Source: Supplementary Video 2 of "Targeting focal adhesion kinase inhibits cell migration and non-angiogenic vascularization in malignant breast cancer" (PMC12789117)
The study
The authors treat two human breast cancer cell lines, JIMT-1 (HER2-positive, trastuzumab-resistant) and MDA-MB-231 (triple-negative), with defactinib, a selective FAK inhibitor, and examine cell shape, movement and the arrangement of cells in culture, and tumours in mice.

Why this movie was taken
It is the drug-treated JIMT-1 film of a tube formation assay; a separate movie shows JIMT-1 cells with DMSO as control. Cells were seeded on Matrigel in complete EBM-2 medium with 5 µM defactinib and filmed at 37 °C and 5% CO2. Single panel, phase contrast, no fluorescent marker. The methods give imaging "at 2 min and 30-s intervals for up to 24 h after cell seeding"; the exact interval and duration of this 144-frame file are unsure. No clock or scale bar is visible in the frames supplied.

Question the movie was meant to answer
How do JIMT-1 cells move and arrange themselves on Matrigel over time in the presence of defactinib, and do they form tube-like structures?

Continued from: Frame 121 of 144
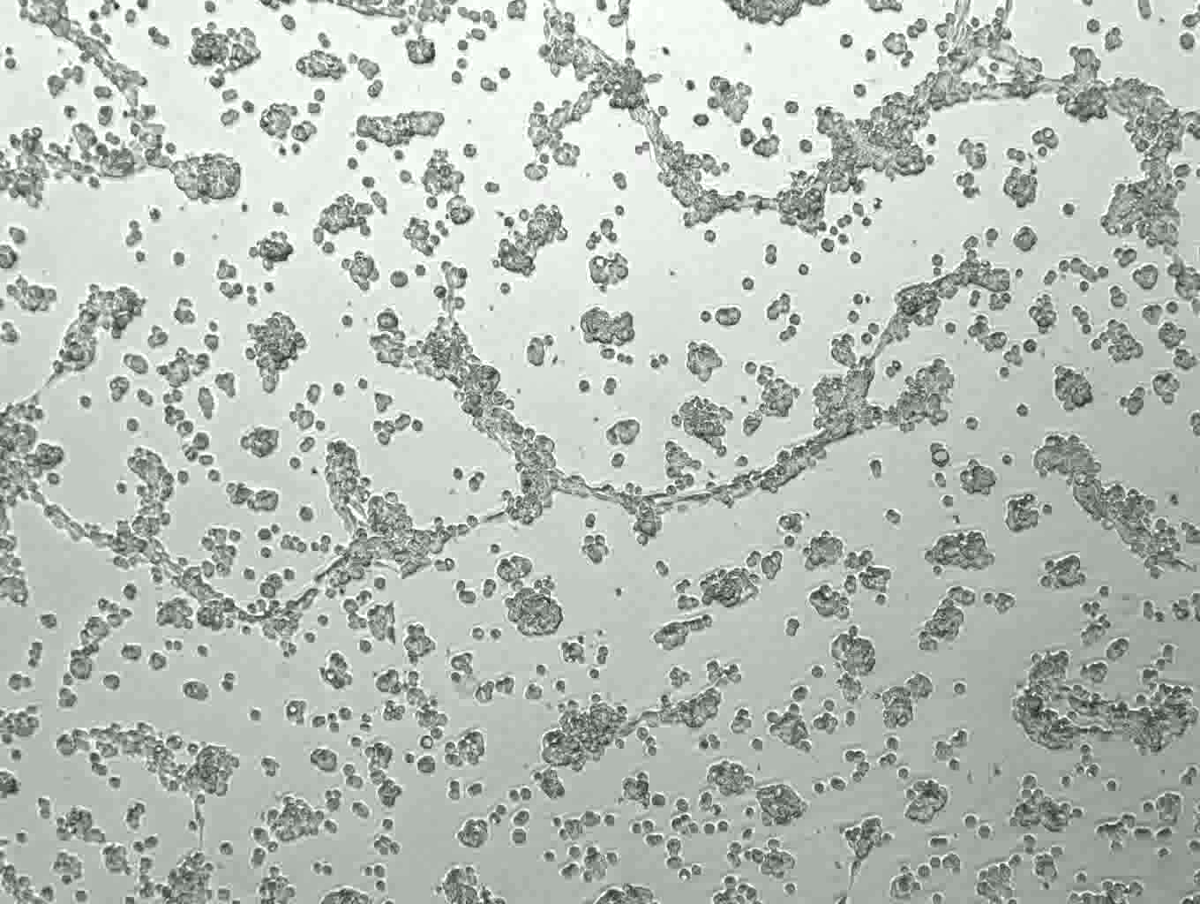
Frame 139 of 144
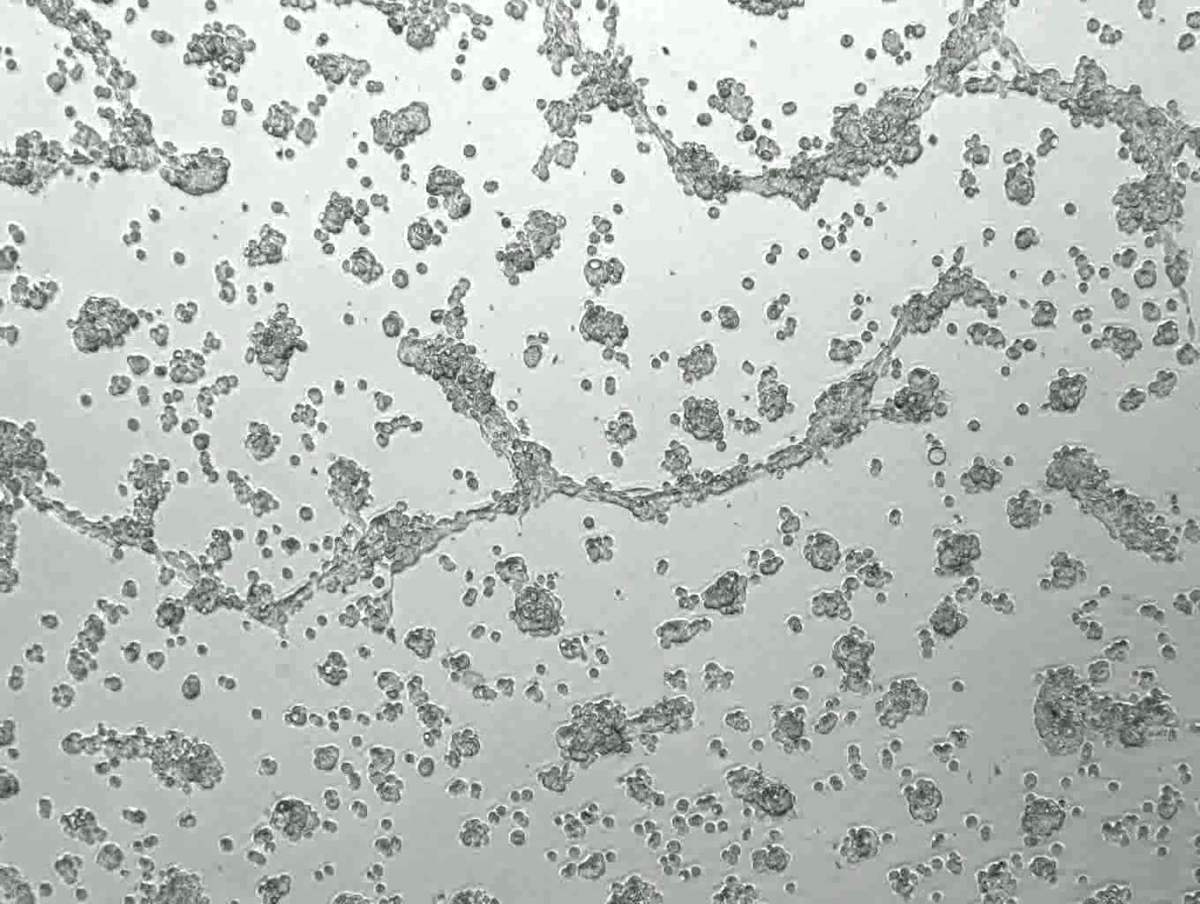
The JIMT-1 network keeps coarsening in defactinib, and one event gives the clearest sign yet of tension. Early in the interval, an island tethered by a thin, tapered strand to the cluster at the left edge loses that link within a single frame. It shortens at once and is about a third shorter ten frames later, with its width almost unchanged. This is what the counter-pull idea predicts: once an anchor fails, actomyosin tension and cadherin cohesion have little to oppose them.

The paired cords along the gel streaks lose the slit between them and collapse into one broad mass, a second small opening filled by cohering cells. Cords held at both ends instead become smoother. The beaded bridge in the upper cord fills into a continuous bundle, and the small lump below the central arc is absorbed into it, so neighbouring cells were probably drawn in. The forked tip of the rising arm draws in and thickens but stays bent and lumpy, with round cells along its edge, and the side lobe at the arc's opposite end shrinks to a rounded knot on a narrow neck.

The large ring stays open, and many cells remain round and single. JIMT-1 cells therefore form partial cords despite the drug, but these are far less connected than the mesh in the DMSO film at the same frame.

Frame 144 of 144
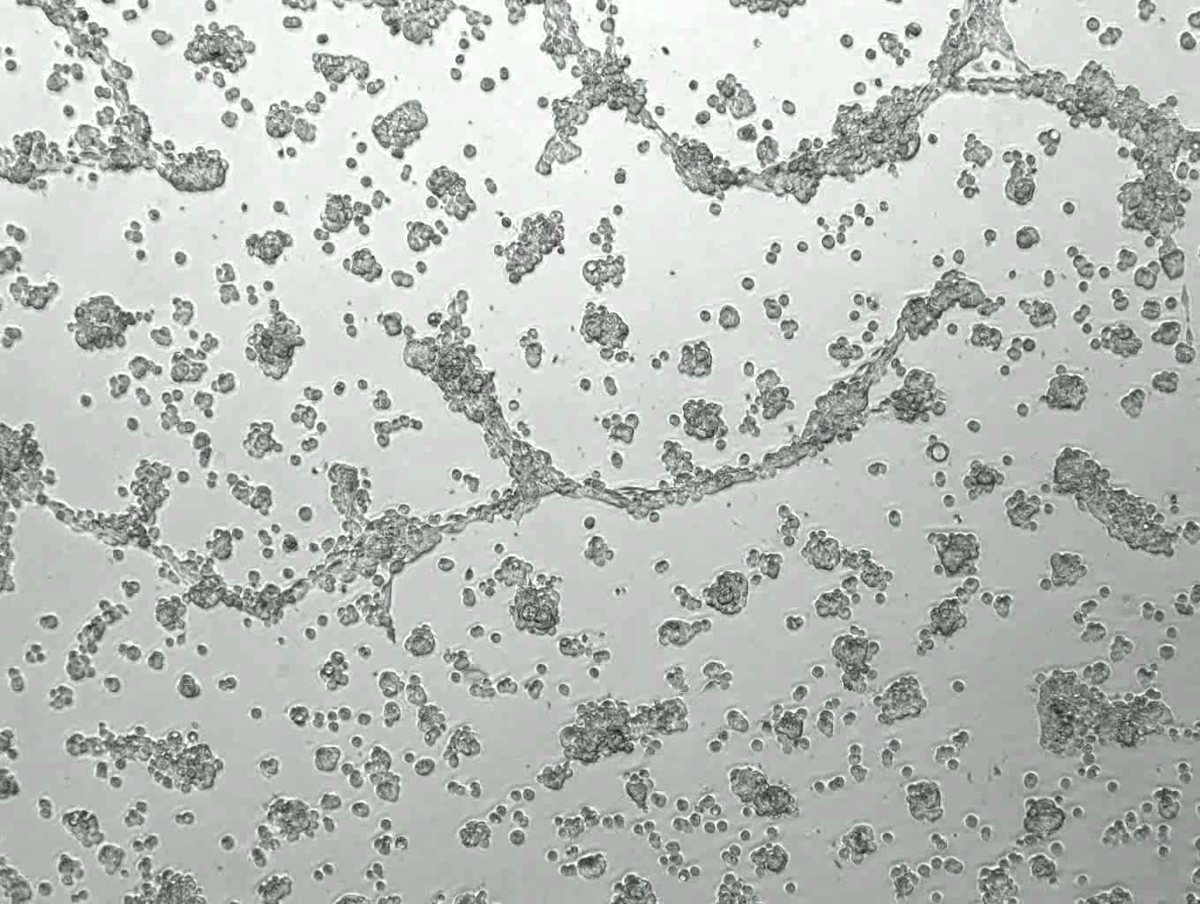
The JIMT-1 network is holding its layout at the end of the film, with only small adjustments over these few frames. The central arc stays suspended between its junctions, and no new cord forms, so cell-cell cohesion and matrix anchorage still balance contractile pull. At the upper cord's far junction, a small triangular opening persists between straight strands, as expected if tension holds cells along its edges. A free-ended cord draws in slightly, continuing the compaction of poorly anchored groups.

By this last frame, defactinib-treated JIMT-1 cells have built cords, partial loops and at least one small closed mesh, yet many remain as round cells or islands. This shows that 5 µM drug does not abolish assembly. The DMSO film ends with nearly all its cell-covered area in one connected mesh around many openings, whereas here the largest connected group holds only about a fifth, so the drug-treated network is clearly reduced in this field. With one field per condition, the size of that effect is uncertain. Neither lumens nor actual FAK inhibition can be judged here.

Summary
JIMT-1 cells on Matrigel organise through a balance between cell–cell cohesion, matrix anchorage and probably actomyosin tension. Times are frame numbers, because the interval is unsure. At frame 1 nearly all cells are round and mostly single. By frame 17 they form pairs and clumps; by frame 35 they form short chains, and a minority have elongated. By frame 52 chains become continuous cords, including a central arc that persists to the end. Between frames 52 and 86 cords recruit neighbours, thicken and join into partial loops. From about frame 86 coarsening dominates: cords between anchors become smoother, free-ended groups shorten and round, and some links are lost. A small ring fills in by frame 121, and a pair of parallel cords fuses by about frame 130. Between frames 124 and 125 an island near the left edge loses its tether and then shortens by about a third. By frame 144 a few cords remain among compact islands and many round single cells. Tension, cadherin cohesion and FAK inhibition are inferred, as none was measured here.

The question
In 5 µM defactinib, JIMT-1 cells gather mainly by local capture and then by shared pulling, with little sign of long-range crawling by single cells. They do form tube-like cords, first clear by frame 52 and most extended around frame 86, so the drug does not abolish assembly in this field. It does appear to delay and reduce it. In the DMSO film, from a similar starting density, cells are elongating around bare gaps by frame 17 and form a connected mesh by about frame 35–52. At frame 144 nearly all its cell-covered area is one connected network, against about a fifth here. Treated cells become nearly still after about frame 25, whereas DMSO cells keep moving. The same contrast appears in MDA-MB-231: a net in DMSO, isolated clusters and short rods in 10 µM drug. Each condition is one field, and equal timing after seeding is assumed. Lumens cannot be judged, so "tubes" here means cords.

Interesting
Anchorage seems to decide a group's fate. Cords held at both ends persist, whereas free-ended groups and the released island shorten (frames 86–144). Tension may maintain cords; in other work JIMT-1 tube formation required Rho activity [PMC6683360]. Confidence is moderate; laser-cutting cords, blebbistatin and bead tracking in the gel would test it.

Small openings may be less stable under the drug. The upper-left ring and the slit between parallel cords both fill (frames 103–130), while the large clearing stays open. Yet one small opening persists here, and many persist in DMSO, so size alone does not decide; weak spreading or anchorage may let cohesion win. Confidence is low; measuring opening fate against size in replicate fields of both conditions would test it.

Cells behave differently under one treatment. Some elongate within cords while many stay round and single (frames 35–144). They could differ in residual FAK activity, viability or simply neighbour contact. Defactinib also inhibits Pyk2 [PMC4844649], so Pyk2 is an unlikely rescuer, and in triple-negative cells Pyk2 was reported to restrain vascular mimicry [PMC13362414]. The split is clear, its cause unknown; phospho-FAK and phospho-Pyk2 staining, a viability dye and varied seeding density would help.

